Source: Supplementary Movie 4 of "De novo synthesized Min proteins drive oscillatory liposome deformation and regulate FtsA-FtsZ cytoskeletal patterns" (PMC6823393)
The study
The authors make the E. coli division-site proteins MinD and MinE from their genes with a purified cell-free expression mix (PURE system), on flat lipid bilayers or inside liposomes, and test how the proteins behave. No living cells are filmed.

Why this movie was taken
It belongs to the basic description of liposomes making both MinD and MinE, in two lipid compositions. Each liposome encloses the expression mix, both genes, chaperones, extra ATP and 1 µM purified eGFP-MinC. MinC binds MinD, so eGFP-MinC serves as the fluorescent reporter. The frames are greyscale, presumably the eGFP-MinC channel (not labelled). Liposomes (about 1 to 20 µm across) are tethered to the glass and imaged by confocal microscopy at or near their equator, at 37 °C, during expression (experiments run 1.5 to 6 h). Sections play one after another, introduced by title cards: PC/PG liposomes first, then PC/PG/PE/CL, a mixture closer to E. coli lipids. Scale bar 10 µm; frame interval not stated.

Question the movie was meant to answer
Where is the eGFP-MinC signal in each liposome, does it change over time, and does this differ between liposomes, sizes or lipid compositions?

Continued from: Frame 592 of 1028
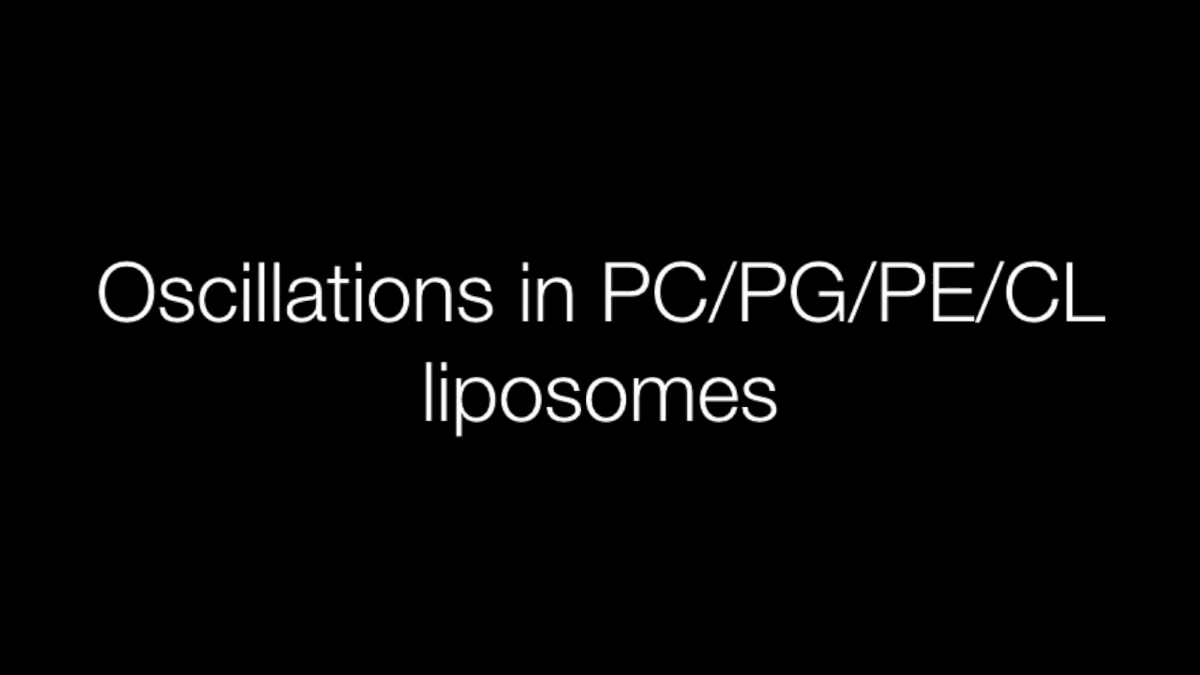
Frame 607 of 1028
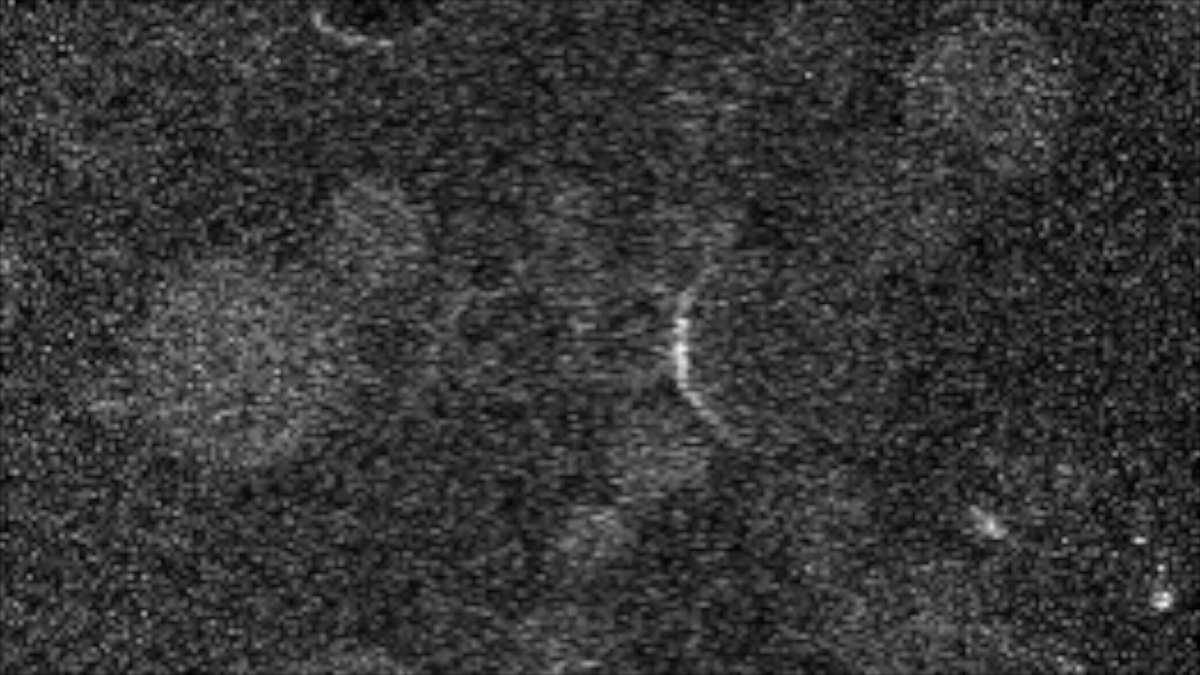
MinD appears to be bound along only one side of a large central liposome in the PC/PG/PE/CL mixture: eGFP-MinC marks a bright arc of its membrane, fading toward both ends, while the rest of the rim is barely detectable and the lumen is dim. Such a patch is what cooperative MinD recruitment would produce if MinE keeps the remaining membrane clear. It could be part of a travelling wave or side-to-side oscillation, but one image cannot separate these from a fixed patch or an obliquely sectioned membrane. The test is whether the arc moves, or fades and returns elsewhere.

Several other liposomes, including a large one and its small neighbour, hold MinC in their lumens, so little MinD is holding it at their membranes. A liposome cut off by the field edge shows a partial rim around a dark lumen, probably MinD-bound. The compact bright spots away from these rims may be protein or lipid aggregates. No cycling has been shown in this mixture yet.

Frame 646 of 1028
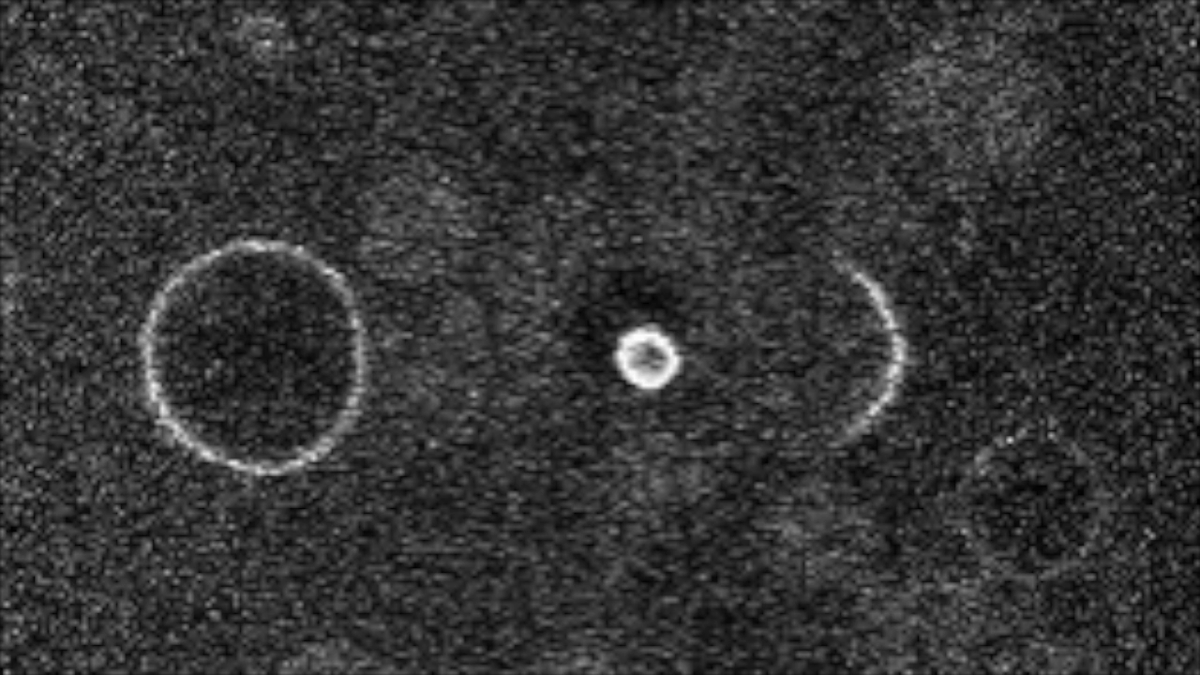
MinD is redistributing in the PC/PG/PE/CL liposomes, and two neighbours do it in different ways. In the central liposome, eGFP-MinC fades from its first arc, then marks the opposite side and stays there. This argues against a fixed patch and fits MinD leaving one region, probably through MinE-stimulated release, and rebinding where MinE is scarcer. The first arc weakens before the new one is strong, and no bright intermediate position was sampled, which favours side-to-side switching, but a fast travelling wave remains possible.

The large liposome with lumenal MinC instead binds MinD all round at once: between two images its filled lumen becomes a complete rim around a dark interior, as expected of cooperative recruitment.

Several others gain faint rims that then weaken or vanish. In a small liposome beside the central one, such a rim fades before a much smaller, very bright body appears within its outline and resolves into a ring. The rest of the area inside that outline turns darker than the surroundings, so the outer liposome is probably still there and has given up its MinC. An inner vesicle collecting MinD from the shared lumen fits this best, although a bud could do the same.

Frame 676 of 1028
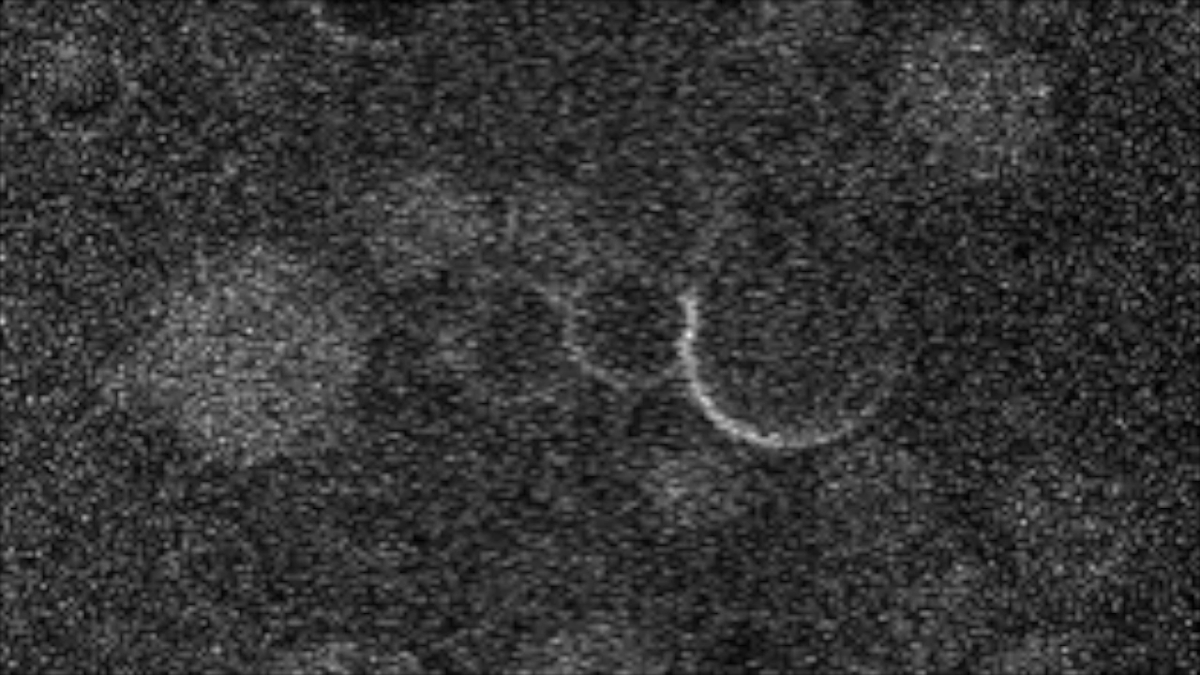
MinD's bound zone is now travelling around the membrane of the central liposome. The eGFP-MinC arc dwells on one side, then its label fades there while extending along the lower rim, and it ends brightest on the opposite side. These intermediate positions correct my earlier leaning toward side-to-side switching: this passage looks like a wave, probably with MinE releasing MinD at the rear while MinD recruits more ahead.

The large liposome instead releases MinD all round: its rim weakens as the lumen fills, then disappears, so whole-rim cycling also occurs with PE and cardiolipin.

The small bright ring beside the central liposome becomes misshapen and fades as a larger faint rim returns around a dark lumen. In one image the fading body still glows at one edge of the area enclosed by the returning rim, so two membranes exist at once. This favours MinD switching from an inner vesicle or attached bud to the outer membrane over one liposome swelling. In another liposome a faint rim fades while a bright compact body appears at its edge and then dims; seen once, this could be a drifting particle.

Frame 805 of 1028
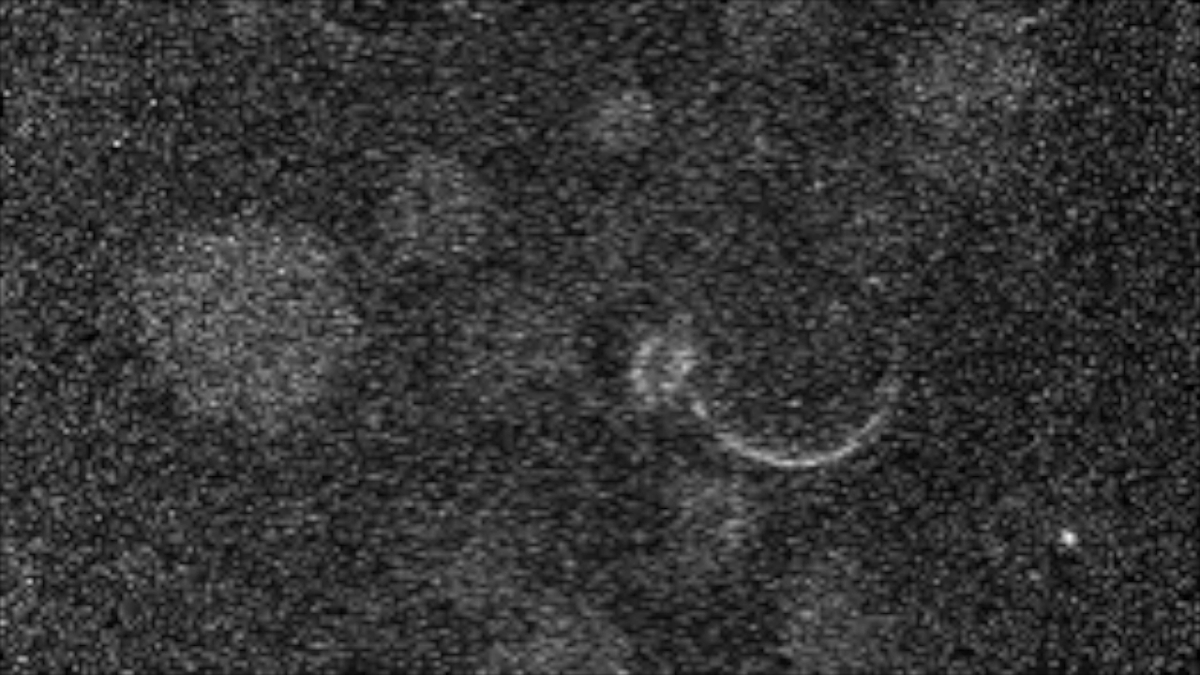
MinD runs three more whole-rim cycles in the large PC/PG/PE/CL liposome, about 43 frames apart. eGFP-MinC alternates between a filled lumen and a rim around a nearly black interior, so almost the whole pool binds and then releases. Rim strength and spacing hold steady, so ATP and MinE activity are probably still sufficient. A liposome at the lower edge also gains and loses its rim three times, each time an image or two after the large one, so its period is nearly the same.

In the central liposome, the MinD zone persists as an arc, mostly on the side facing its small neighbour, and now shifts along the bottom toward the far side. The upper membrane never lights, so a full circuit is not shown; a wandering or back-and-forth zone fits as well as my earlier wave.

That neighbour repeatedly swaps a faint, wide rim for a small bright body beside the central liposome, and another above it does something similar. While the body is bright, the area inside the wide outline is again darker than the surroundings. Such regular recurrence makes a passing particle unlikely and fits MinD alternating between an outer membrane and an inner vesicle or attached bud; shape change is possible but not needed to explain it.

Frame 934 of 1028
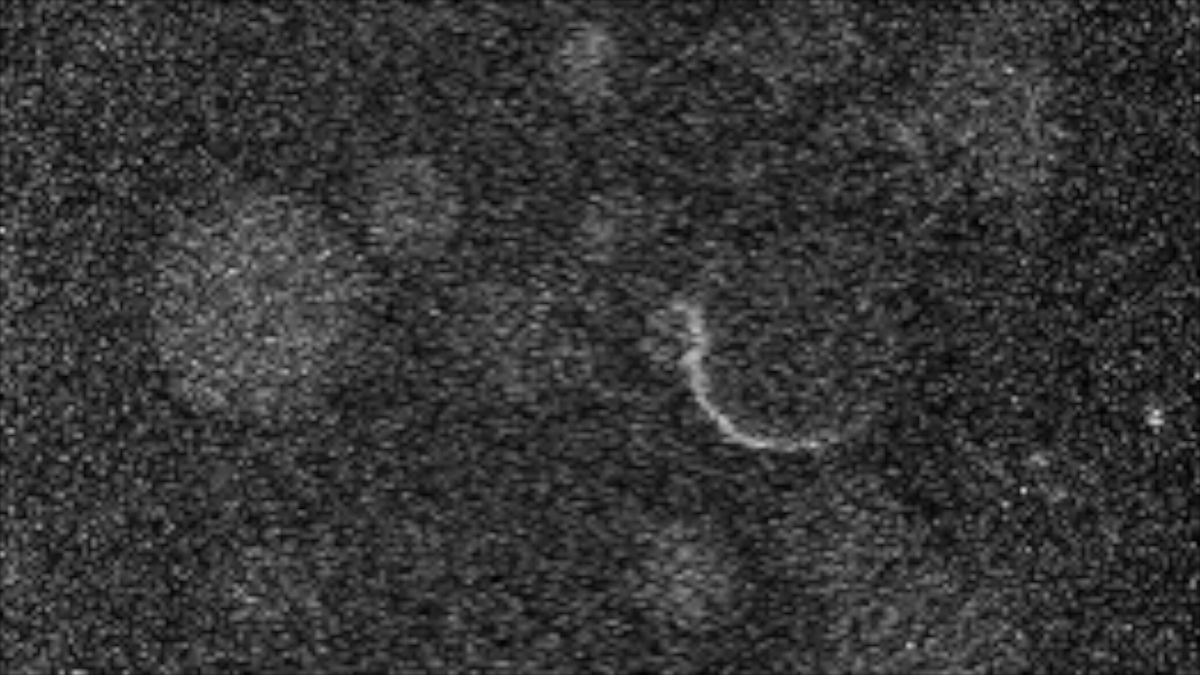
MinD completes three more whole-rim cycles in the large liposome, still about 43 frames apart. Each time eGFP-MinC leaves an evenly filled lumen for a complete rim of similar brightness, then returns, so the cycle is not visibly weakening. The rim now persists for roughly half of each cycle, longer than in its first ones, so release has become more gradual. The liposome at the lower edge gains and loses its rim within an image step of the large one, probably because the two periods are similar, as their membranes are separate.

In the central liposome, the MinD arc travels from the bottom to the far side and partly up it. It then reappears along the bottom and ends on the side facing its small neighbour. The upper side near that neighbour stays dark, so this favours a back-and-forth zone over a full circuit, although a wave crossing membrane outside the confocal plane remains possible.

The neighbour alternates between a small, bright ring or clump and a wide, faint ring, and once shows both: the wide ring with a bright body at its edge, against the central membrane. This supports two membranes sharing MinD in turn, an outer one and an inner vesicle or attached bud. The central membrane looks kinked where they touch, so mechanical deformation is also plausible.

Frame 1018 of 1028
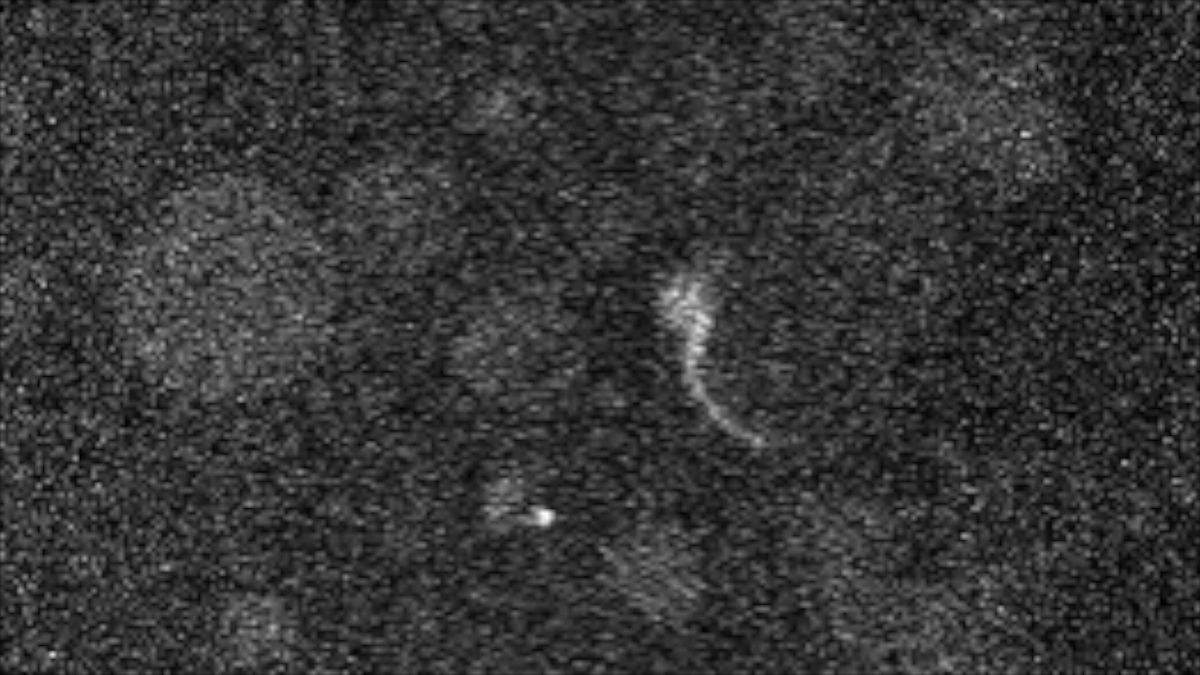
MinD binds and releases around the whole membrane of the large liposome twice more. eGFP-MinC leaves the filled lumen for a strong rim around a dark interior, and this rim weakens before the lumen refills. Both bound phases begin with rims as bright as in earlier cycles, so the fainter rims in between are the release phase, when MinE is probably stripping MinD faster than it rebinds. Binding comes within one image step but release takes several, as cooperative recruitment followed by delayed MinE action would produce. The oscillator therefore shows no sign of running down here.

The central liposome keeps its MinD zone on the side facing its neighbour, retracting from the bottom without crossing to the far side. The zone is therefore mobile at times but can dwell, which still fits a back-and-forth pattern better than steady rotation.

That neighbour goes from a small body to a bright compact ring, then a wide faint ring, and ends as a bright clump at the contact. The repeat again fits MinD switching between an outer membrane and an inner vesicle or attached bud, without excluding shape change. Whole-rim cycling and a localised zone thus coexist in the same lipid mixture, so lipid composition alone does not set the pattern.

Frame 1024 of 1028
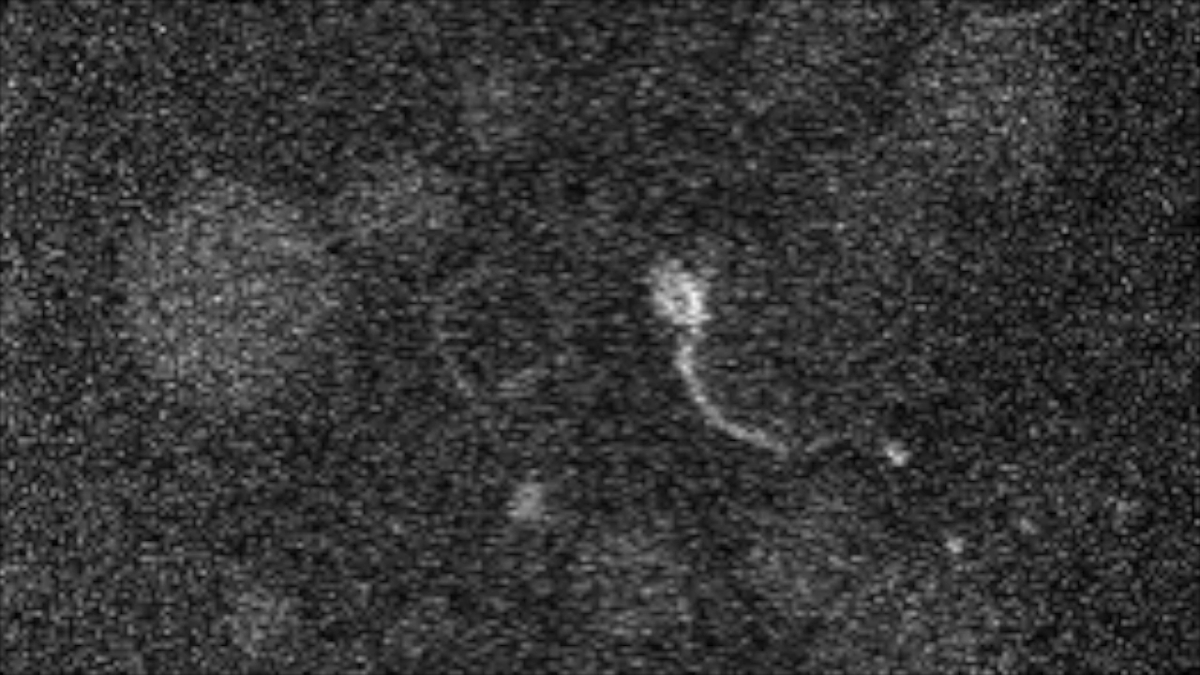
The Min system changes little in this short interval. The strong rim that flashes up on the large liposome is not a new cycle: that image repeats, down to its noise, one already shown near frame 823, and was evidently spliced in out of order. Leaving it out, the large liposome keeps eGFP-MinC in its filled lumen, still in the MinD-released phase it had just entered. The lower-edge rim and the far-side arc of the central liposome belong to the same repeated image and are not events here.

In the central liposome, the MinD zone stays on the neighbour-facing side and lower membrane, with the upper membrane dark. It dwells where it was, probably because MinE keeps the rest of the membrane clear of MinD.

The neighbour remains a bright, compact body against the central membrane, its MinD-rich phase. A liposome between it and the large one, filled a moment earlier, now shows a faint rim, so MinD there has probably begun to bind. The new bright spots beyond the central liposome could be aggregates or small vesicles. With so little real time shown, nothing here says whether cycling is weakening.

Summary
The PURE system inside each liposome makes MinD and MinE. From other work, MinD-ATP binds membrane cooperatively and MinE stimulates its release; eGFP-MinC rides on MinD. Times are frame numbers, since no interval is given.

In PC/PG (about 95–515), three liposomes of about 10 µm repeatedly move MinC between lumen and rim, each on its own schedule: roughly every 46, 49 and 75 frames. A neighbouring liposome of about 4 µm cycles about every 34. Binding is abrupt and release gradual. Rims of the upper and lower cyclers slowly weaken. The largest liposome and a clump-containing one keep their rims, but the largest gradually loses MinC from rim to lumen; two others stay lumenal.

In PC/PG/PE/CL (about 607–1018), one large liposome cycles around its whole rim about every 43 frames without weakening. The central liposome instead carries a MinD arc that shuttles between its two sides through the bottom and is never seen on its upper membrane. Its small neighbour alternates between a wide, faint ring and a compact, bright body. The image at about 1019–1022 repeats the one at 823 and adds no event.

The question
The movie answers partly. It shows clearly that eGFP-MinC can occupy the lumen, the whole rim or a membrane arc, and that this changes with time in some liposomes but not others. In PC/PG, compare the upper liposome at 220 (rim) and 511 (lumen) with the largest, rim-bound in both. In PC/PG/PE/CL, 646–1018 show whole-rim cycling beside the mobile arc.

Both mixtures support whole-rim cycling. A sustained arc appears only with PE/CL, but in one liposome, so a lipid effect is unproven; the same study's Movie 5 shows circling arcs in PC/PG. Similar-sized liposomes differ in period and in whether they cycle, so size alone does not set behaviour. Periods can be compared within a section, not between sections, and too few liposomes are shown to test size.

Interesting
1. One PC/PG liposome elongates each time MinD binds (up to about 1.3 times as long as wide), stays so while the rim fades, and rounds up when MinC is lumenal. Another of similar size stays circular. MinD insertion may deform only slack membranes. Recurrence, and similar dye-labelled liposomes in the same study, make me fairly confident of the link, less of the mechanism. Test with fast z-stacks, varied osmolarity and a MinD-only control.

2. Whole-rim cycling and a localised arc coexist in one mixture, and the arc spares the upper membrane. MinD:MinE ratio or contact with the neighbour may select the pattern. Coexistence is clear; the cause is a guess. Test by encapsulating purified proteins at set ratios and imaging isolated liposomes in 3D.

3. Inner membranes may take part in the cycle. Spots in the upper PC/PG liposome peak as its rim forms and fade before it. The central liposome's small neighbour seems to pass MinD between an outer membrane and an inner vesicle or bud: its outline stays dark around the bright body, and both were seen together at 659 and 905. I am fairly confident that two membranes share the pool, unsure of their geometry. Test by co-imaging a lipid dye and comparing liposomes with and without inner vesicles.

